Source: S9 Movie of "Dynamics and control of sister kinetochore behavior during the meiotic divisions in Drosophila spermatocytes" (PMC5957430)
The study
The authors film living Drosophila spermatocytes, released from dissected testes as cysts in culture medium, to follow chromosomes and kinetochores through the meiotic divisions in normal and genetically altered cells.

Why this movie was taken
It shows spermatocytes in which Fzy/Cdc20, an activator of the anaphase-promoting complex/cyclosome (APC/C), was depleted by spermatocyte-specific RNAi. Cells express Cid-EGFP (centromeres; green) and His2Av-mRFP (histone, marking chromosomes; magenta). Loss of the diffuse His2Av-mRFP signal from the nucleus is used to score nuclear envelope breakdown. Mitochondria give a weak autofluorescent background in the green channel. Single panel, showing eleven spermatocytes of one cyst and a somatic cyst cell. Each frame is a maximum intensity projection of 24 sections 800 nm apart, every 90 s, at 25°C. The printed clock (h:min:s) runs from 0:00:00 to 6:46:30. Scale bar 10 µm.

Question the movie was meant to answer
How do the chromosomes, centromeres and overall appearance of Fzy-depleted spermatocytes change over time, and with what timing?

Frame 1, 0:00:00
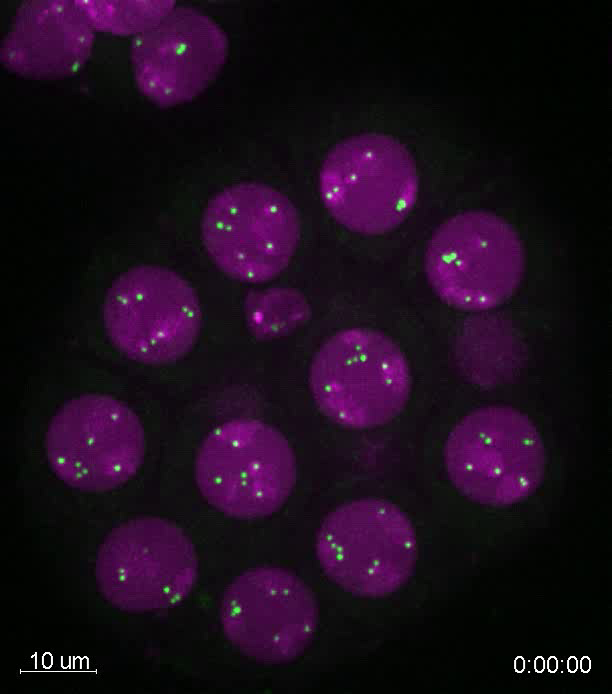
These are primary spermatocytes of a single *Drosophila* cyst, sister germ cells that develop in near synchrony within an envelope of somatic cyst cells. Each carries four pairs of homologous chromosomes. Normally the nuclear envelope breaks down, the spindle captures the kinetochores, and each bivalent is pulled toward both poles. Once attachments satisfy the spindle checkpoint, Fzy/Cdc20 activates APC/C, which marks securin and cyclin B for destruction. Separase is then freed to release the homologs, Cdk1 activity falls, and the cell exits meiosis I and goes on to meiosis II. Depleting Fzy tests how much of this sequence fails without that activator; the simplest prediction is normal entry followed by arrest before anaphase.

The cells are now in late prophase I, still before division. Diffuse His2Av-mRFP fills smooth, round nuclei about 12–13 µm across, so their envelopes are intact, and its slightly brighter patches, often near the nuclear edge, are chromosome territories not yet condensed into compact bivalents. Cid-EGFP dots are scattered or loosely clustered; the central nucleus shows about eight, as expected if homologous centromeres are apart while sister centromeres remain together. The small, irregular nucleus with a dense chromatin spot is probably the somatic cyst cell, a useful non-meiotic comparison.

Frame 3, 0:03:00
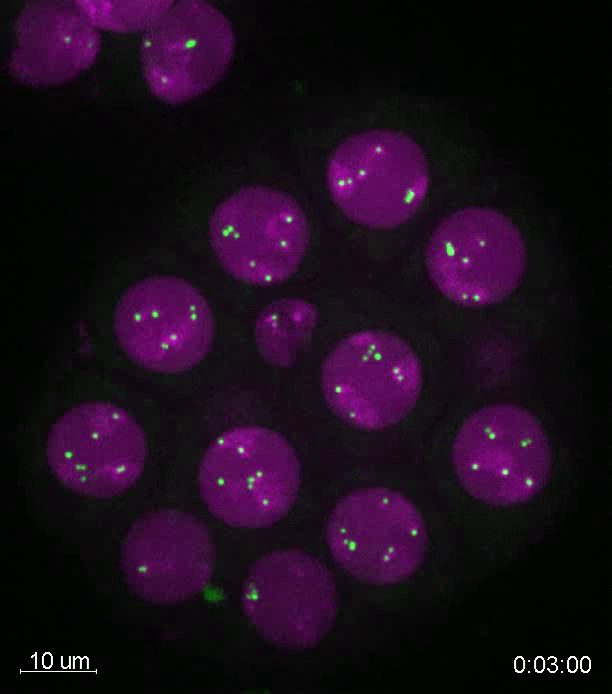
The spermatocytes remain in late prophase I, with no sign of meiotic entry. His2Av-mRFP still fills round, smooth-edged nuclei, so the envelopes hold, and the chromosome territories have not condensed further. Within the nuclei, Cid-EGFP dots keep their overall layout but shift slightly against their neighbours, as when a loose row in one nucleus draws into a tighter cluster. Such short, local movements fit centromeres confined to their territories, probably jostled by thermal and cytoskeletal forces rather than pulled by a spindle, which could not reach them through an intact envelope.

Two nuclei at the cyst edge dim and lose most of their centromere dots, but this is not envelope breakdown: they stay round and evenly filled, so they have most likely moved partly out of the imaged depth as the cyst shifts. The presumed somatic nucleus changes outline and its dense chromatin spot moves, suggesting that this thin, flexible cell deforms or turns between the stiffer-looking spermatocyte nuclei.

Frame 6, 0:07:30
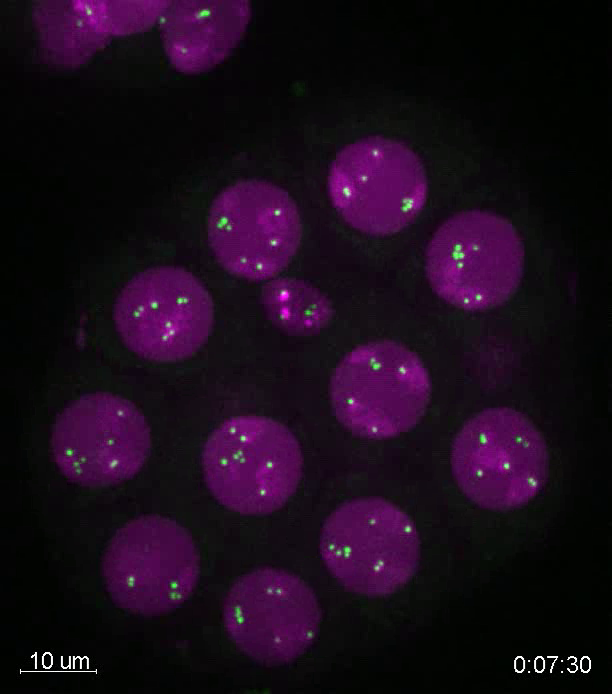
The spermatocytes are still in late prophase I: diffuse His2Av-mRFP fills every round nucleus, so the envelopes are intact, and no territory has condensed into a compact bivalent. The two edge nuclei have regained several Cid-EGFP dots without changing shape, which supports the earlier reading that they had drifted partly out of the imaged depth.

Inside the nuclei, some centromeres prove quite mobile. In the central-lower nucleus, three small dots travel together nearly 3 µm, leaving one neighbour and coming to lie beside another, while the dots beside the brighter chromatin territories barely move. The earlier picture of centromeres confined to their territories therefore does not hold for all of them. The trio may include the tiny fourth chromosomes, which little chromatin would hold back, but Cid-EGFP cannot identify them.

The presumed somatic nucleus is now oval, with several dense chromatin spots and clustered centromeres, consistent with continued turning and deformation rather than division.

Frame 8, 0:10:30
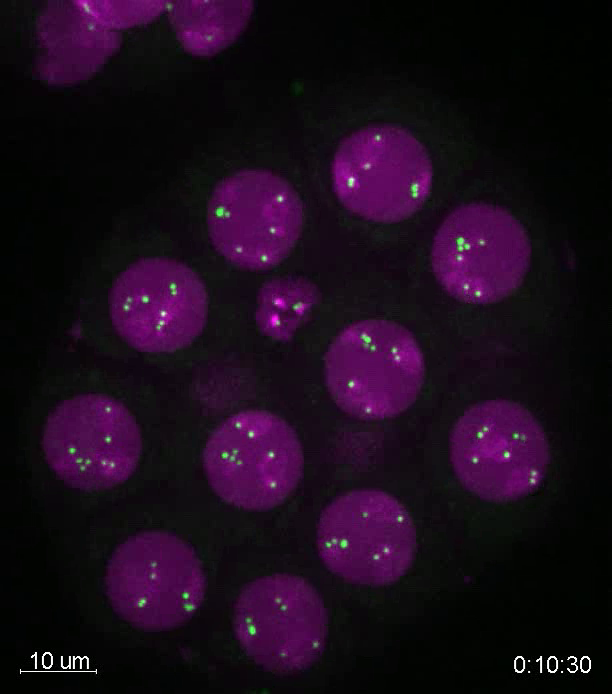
The spermatocytes remain in late prophase I: diffuse His2Av-mRFP still fills every round nucleus, so the envelopes hold, and the territories have not condensed.

Centromeres keep rearranging locally. The mobile trio in the central-lower nucleus has drifted about 1 µm closer to its neighbour, making a loose group of four, while other dots there hold their positions. In one nucleus on the cyst's flank, a close pair of dots turns by roughly a right angle yet stays together; in another nucleus, a nearly merged pair resolves into two. Such changes fit tumbling or small separations of neighbouring centromeres, and projection can exaggerate them, so they need not mean that homologs or sisters are parting.

The presumed somatic nucleus becomes lobed and indented within 3 minutes, probably under cytoskeletal forces or pressure from its neighbours. Faint His2Av haze between the spermatocytes is probably from nuclei mostly outside the imaged depth; two dots newly visible in an edge nucleus fit the same slow shifting.

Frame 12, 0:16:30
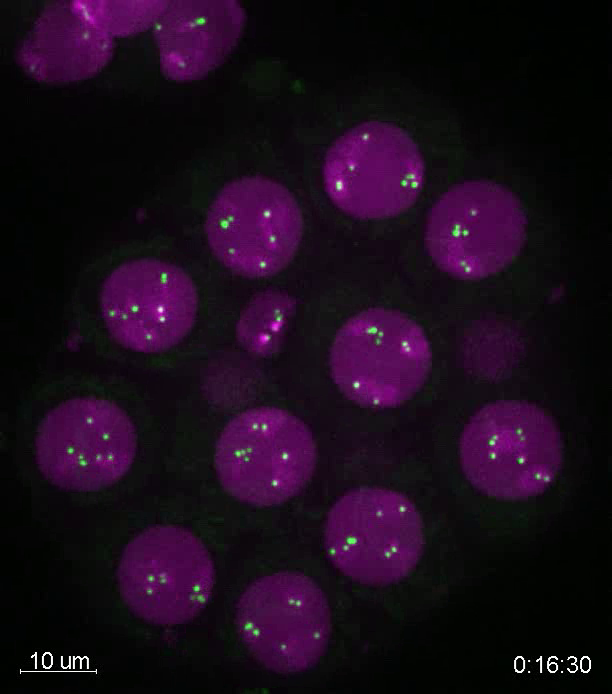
The spermatocytes are still waiting in late prophase I: diffuse His2Av-mRFP fills every round nucleus, and no territory has condensed. Fzy loss has had no visible effect yet, as expected for a protein whose main known meiotic role comes after envelope breakdown.

Centromeres keep mixing locally. In the topmost nucleus, a tight clump beside the envelope loosens into four resolvable dots and stays open, while in the lower-left nucleus two dots move 1–2 µm toward another group as a cluster near the envelope holds its place. That difference argues against simple rotation of the whole nucleus, although movement in depth could contribute. Other groups tighten and loosen from one frame to the next, so fewer visible dots probably mean overlap rather than stable pairing.

The presumed somatic nucleus loses its lobes and becomes elongated, so its deformation is reversible and was not a sign of fragmentation. A faint round nucleus emerging at the right flank is probably another cyst member entering the imaged depth.

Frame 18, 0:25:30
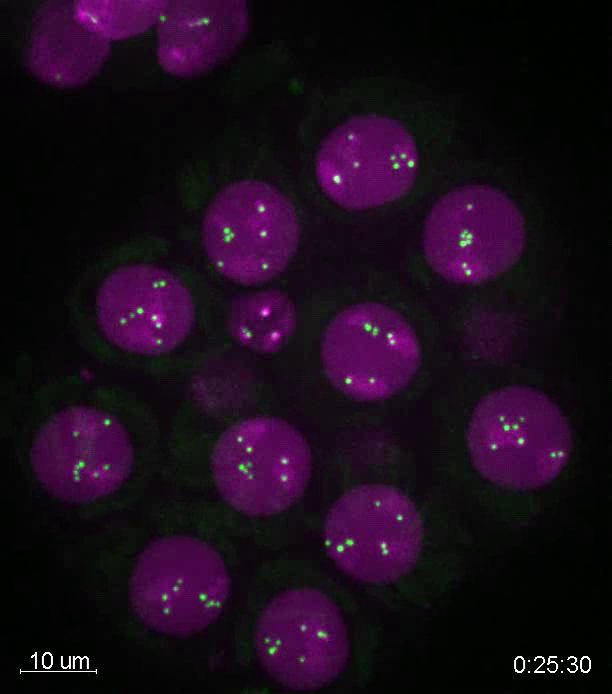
The spermatocytes are still in late prophase I at 25 minutes: diffuse His2Av-mRFP fills all eleven well-imaged nuclei, so their envelopes hold, and no bivalents have condensed.

Centromere grouping remains fluid. In the topmost nucleus, the group of four near the envelope draws together and then reopens, so its earlier loosening was reversible rather than a step toward separation. In the central-lower nucleus, a close pair turns obliquely and shifts toward the neighbouring group, while two other centromeres gradually approach from roughly 4 to 2 µm apart. The group of four beside them stays largely together, which points to local chromatin motion more than whole-nucleus turning, allowing for projection.

The presumed somatic nucleus briefly bulges, then rounds up with its dense chromatin spots spread apart, again without dividing. The faint nucleus at the right flank has dimmed, correcting my suggestion that it was entering view; it probably hovers at the edge of the imaged depth.

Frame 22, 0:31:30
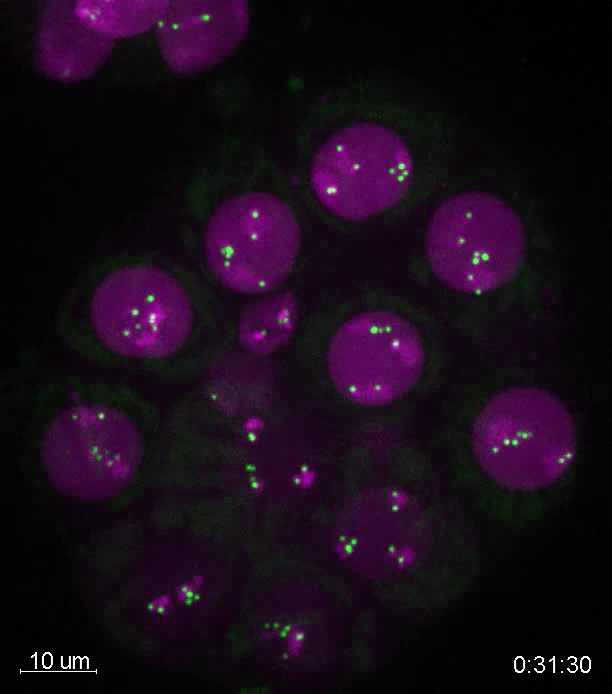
Meiotic entry has begun, starting in the lower part of the cyst. The central-lower and lower-left nuclei lose much of their diffuse His2Av-mRFP between 0:28:30 and 0:30:00, and by 0:31:30 the bottommost and its right-hand neighbour have followed. Nuclear envelope breakdown lets unbound histone leak into the cytoplasm. The left-flank nucleus is dimming with brighter territories, so it is probably next, while the upper nuclei remain filled. This staggering fits a wave of Cdk1 activation, perhaps passed through the ring canals known to link sister spermatocytes.

Chromatin condenses alongside: in the central-lower cell, territories tighten from 0:28:30 into compact masses near their former sites, so a spindle has not yet visibly gathered them. Two masses carry two Cid-EGFP dots each, as expected for the large autosomal bivalents. The remaining four centromeres, with little chromatin, probably belong to the XY and fourth-chromosome bivalents, which supports the earlier guess about the mobile trio. Entry evidently proceeds despite Fzy depletion.

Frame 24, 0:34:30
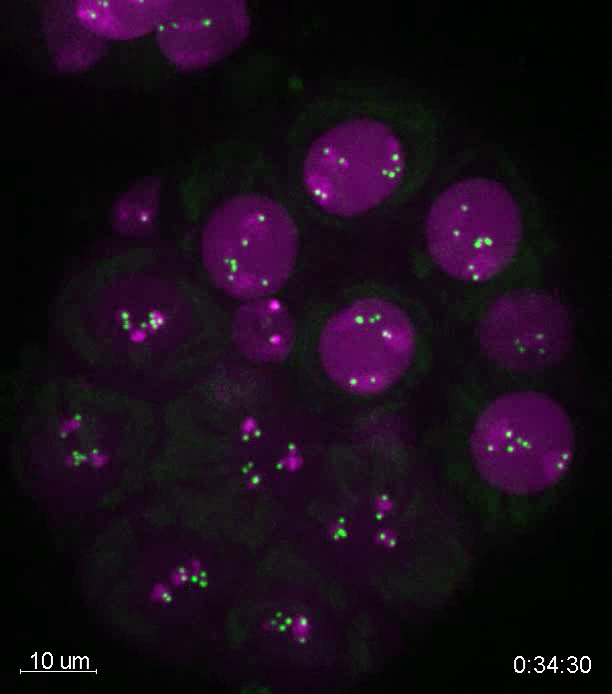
Meiotic entry is spreading up the left side of the cyst. The left-flank spermatocyte, predicted to be next, is largely emptied of diffuse His2Av-mRFP by 0:33:00; the cell above it is already dimming then and is mostly emptied by 0:34:30, so a nucleus drains over about 3 minutes once its envelope becomes leaky. Six of the eleven cells have now entered, while the right-hand, central and three upper nuclei remain intact. In the newest entrant, territories and centromeres draw together before the envelope fails, so condensation leads breakdown, as expected when Cdk1 activity is rising.

In cells that entered earlier, bivalents are beginning to move. In the lower-right cell, two bivalents approach from about 7 to 4 µm. In the central-lower cell, the paired centromeres of two bivalents part slightly, to about 1.5 and 3 µm. Early microtubule pulling could do this, but tumbling remains possible.

A small nucleus newly visible at the upper-left edge may be the second somatic cyst cell; a dim nucleus reappears at the right flank.

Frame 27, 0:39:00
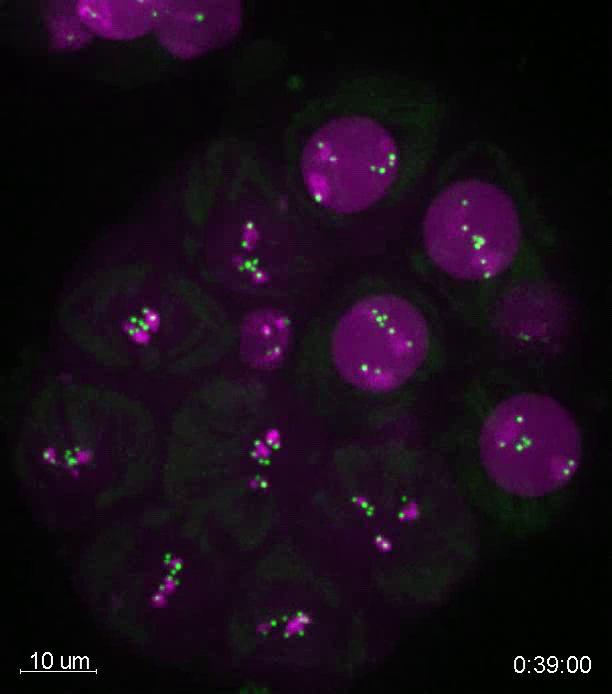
Meiotic entry reaches a seventh spermatocyte, while cells that entered earlier begin gathering their bivalents. The upper-left nucleus loses most of its diffuse His2Av-mRFP between 0:36:00 and 0:37:30, and the remaining haze clears by 0:39:00. Its territories tighten into compact masses over the same minutes. The top, upper-right, central and right-hand nuclei still hold their histone.

In the central-lower cell, bivalents once spread in a triangle collect into a column about 7 µm long, with one passing through a stretched form at 0:37:30. The left-flank cell's neighbour above packs its chromosomes into a cluster about 5 µm across, between curved bands of mitochondrial autofluorescence that probably outline a spindle. Such directed gathering favours microtubule forces over the tumbling I left open earlier. The lower-right bivalents remain dispersed, so progress differs between cells. Early capture and congression therefore seem to tolerate Fzy depletion, as expected before APC/C is needed.

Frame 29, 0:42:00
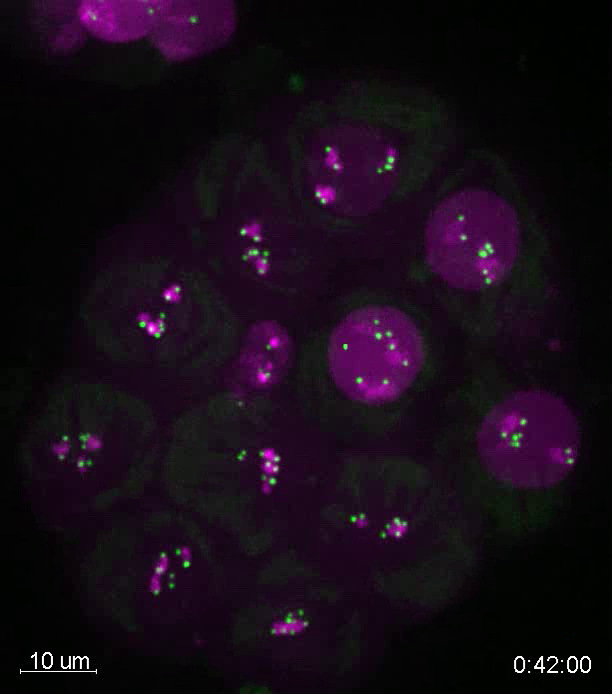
Meiotic entry reaches an eighth spermatocyte, the topmost. Its territories tighten first, one already a compact mass with two centromeres at 0:40:30, and by 0:42:00 the nucleus has lost most of its diffuse His2Av-mRFP. The upper-right and right-hand nuclei are just starting to dim, with nearly a third of their diffuse histone gone and firmer chromatin patches inside, so they are next. The central nucleus still holds its full signal.

In cells already in prometaphase, bivalents are still being repositioned. The tight cluster in the left cell, still packed at 0:40:30, opens within 90 s as one bivalent moves roughly 4 µm away. It keeps two Cid-EGFP dots, so it has left as an intact pair rather than in anaphase. In the central-lower cell, two centromeres with little chromatin, probably a fourth-chromosome bivalent, shift about 3 µm from the column. Meanwhile, two lower-right bivalents come together and the bottommost cell packs its set more tightly. Gathering is therefore reversible, probably because early kinetochore attachments are being corrected.

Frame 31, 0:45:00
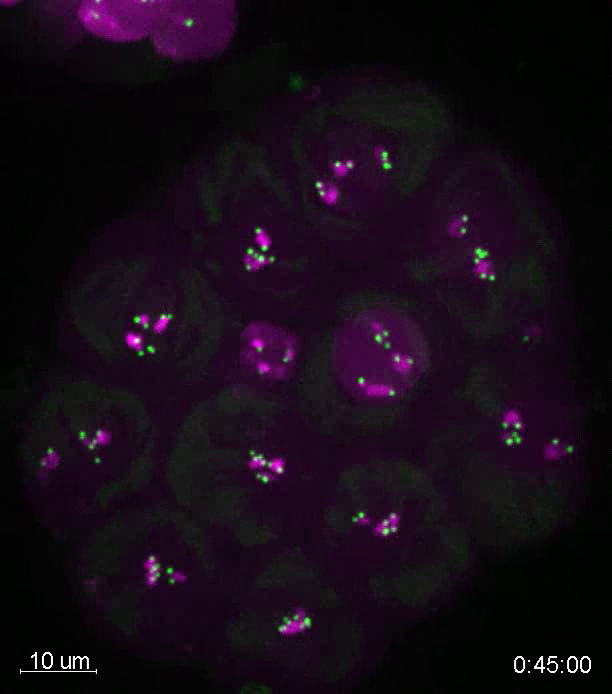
The last three spermatocytes enter meiosis. The upper-right and right-hand nuclei, already dimming at 0:42:00, are mostly emptied of diffuse His2Av-mRFP at 0:43:30 and cleared by 0:45:00. The central nucleus holds out until 0:43:30 and is now losing its histone. Envelope breakdown has therefore crossed the cyst in about 16 minutes, without visible obstruction from Fzy depletion.

In the central cell, one territory condenses into a rod with a centromere at each end, roughly 4 µm apart. Its centromeres were already well separated while the envelope held, so wide early spacing need not mean spindle pulling, weakening my earlier reading of the central-lower cell.

Bivalents in prometaphase cells keep shuffling. The left cell's departed bivalent rejoins the group at 0:43:30, then the set spreads again, supporting reversible attachment. In the left-flank cell, one bivalent moves about 2 µm outward with both centromeres. The earliest entrants, about 15 minutes past breakdown, show no homolog separation, though normal anaphase may not yet be due.

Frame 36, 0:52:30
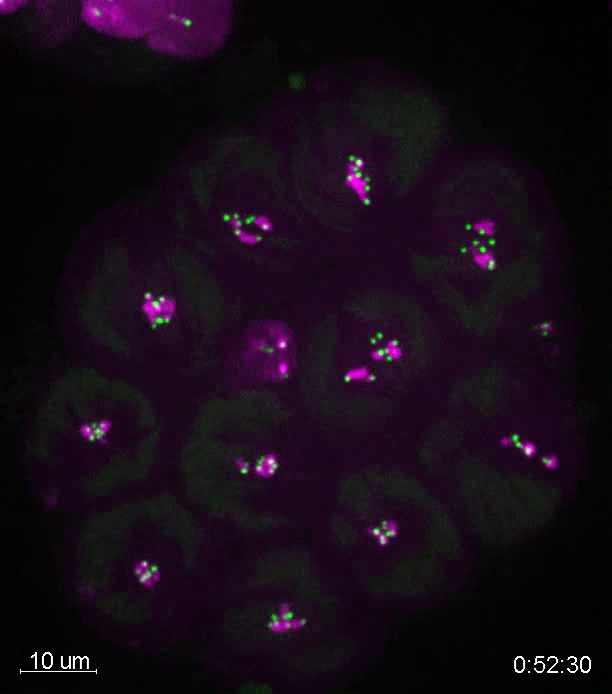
All eleven spermatocytes are now in prometaphase, and spindle forces are winning over scatter in the early entrants. The central cell, the last to enter, empties of most diffuse His2Av-mRFP by 0:46:30 and clears over the next few minutes, while the presumed somatic nucleus keeps its histone.

The left-flank cell's outlying bivalent returns by 0:48:00. The left cell's set strings out at 0:48:00, then packs into a ball about 4 µm wide by 0:52:30. The lower-left and lower-right sets also tighten, as expected if attachment correction is bringing bivalents to balanced positions. The upper-left set instead scatters and re-forms as an arc, consistent with its later entry.

Mitochondria encircle several compact sets, probably around spindles seen nearly end-on, a view that would hide separation in depth. The central cell's rod-shaped bivalent repeatedly shortens and lengthens, probably by tilting. No homolog separation is visible more than 20 minutes after the first breakdown, but that alone does not yet show arrest.

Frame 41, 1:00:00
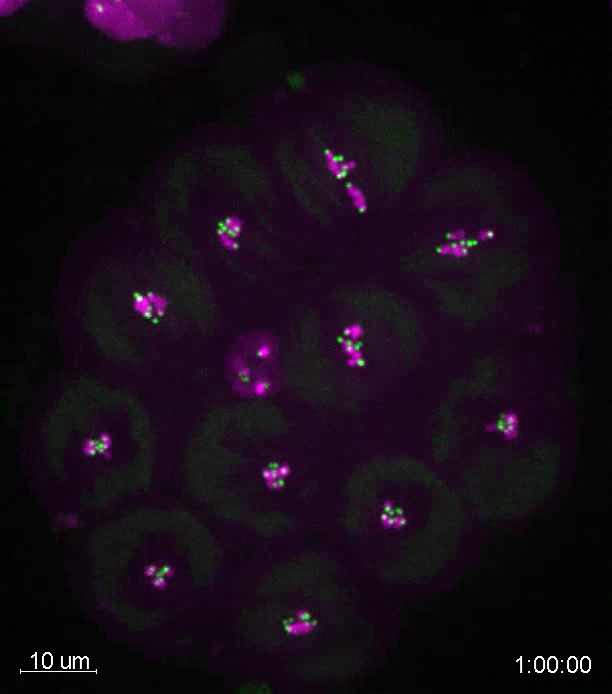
The spindles are now bringing the late entrants' bivalents into order, although attachments remain unstable. In the central cell, the rod-shaped bivalent joins the main set by 0:54:00 as two centromeres with little visible chromatin, probably the fourth-chromosome bivalent, stand about 7 µm away. They stay roughly 1 µm apart and return together by 0:57:00, so this looks like a one-sided pull that was corrected, not homolog separation.

In the upper-right cell, an outlying bivalent swings back; by 0:58:30 it lies parallel to another, with centromeres at opposite ends. Such shared orientation suggests that homologs are being pulled toward opposite poles. The right-hand set gathers from a string into a cluster, and the upper-left arc compacts. The topmost set still strings out between mitochondrial bands, probably along its spindle.

The earliest entrants keep compact sets, apart from the central-lower cell's outlier, which comes and goes. About 30 minutes after the first breakdown, no cell shows anaphase.

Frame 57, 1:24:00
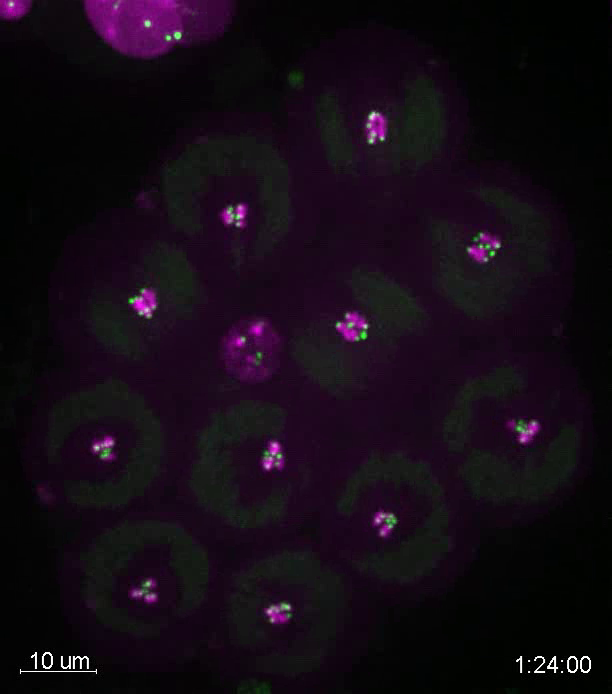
The spermatocytes are converging on metaphase I, and the scrambling of early prometaphase is dying down. The topmost cell shows this best. Its bivalents, strung over about 9 µm at 1:00:00, are packed together by 1:04:30. By 1:16:30 they lie as parallel rods with Cid-EGFP at both ends, aligned with the flanking mitochondrial bands, and they stay that way. This lasting side view strongly suggests stable bi-orientation: opposing kinetochores pull, while the still-joined homologs resist.

The central cell makes one more excursion from 1:01:30 to 1:04:30, when chromatin-poor centromeres, probably including the fourth-chromosome bivalent again, trail a few micrometres away. They are back by 1:07:30, and the set is a compact ball by 1:19:30. The upper-right set has also compacted by 1:12:00.

No homologs separate and no nucleus re-forms, 39 to 55 minutes after breakdown. In a control cyst filmed by the same authors, twelve cells begin anaphase I 26 to 29 minutes after breakdown, so every cell here is now overdue. Arrest for want of APC/C-Fzy is plausible, though a simple delay is not excluded.

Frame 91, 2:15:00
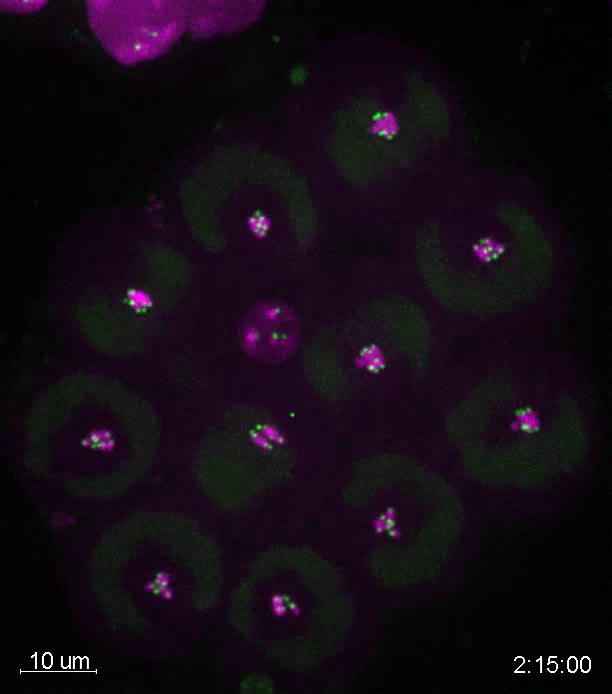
The spermatocytes are holding in metaphase I, and this now looks like arrest rather than a short delay. Roughly 90 to 105 minutes after breakdown, more than three times the interval seen in the control cyst, all eleven keep one compact chromosome set, with Cid-EGFP dots mostly at its margins. No set splits in two, no nucleus re-forms and no furrow appears. This fits bivalents under opposing spindle pull that stay joined because APC/C-Fzy is missing: securin probably persists and keeps separase inactive, while cyclin B keeps Cdk1 high.

The mitochondria still surround the chromosome sets, but some spindles appear to turn. The topmost cell's rods stay in side view until about 1:49:30, then become oblique as its mitochondrial bands rearrange. The central-lower cell's surrounding ring opens, and by 2:15:00 its bivalents lie parallel with centromeres at opposite ends.

There, a lone point about 4 µm from the set was absent 90 s earlier. Similar one-frame points appear elsewhere, as beside the topmost set at 1:31:30, so it is probably imaging noise and not a centromere that has left its partner.

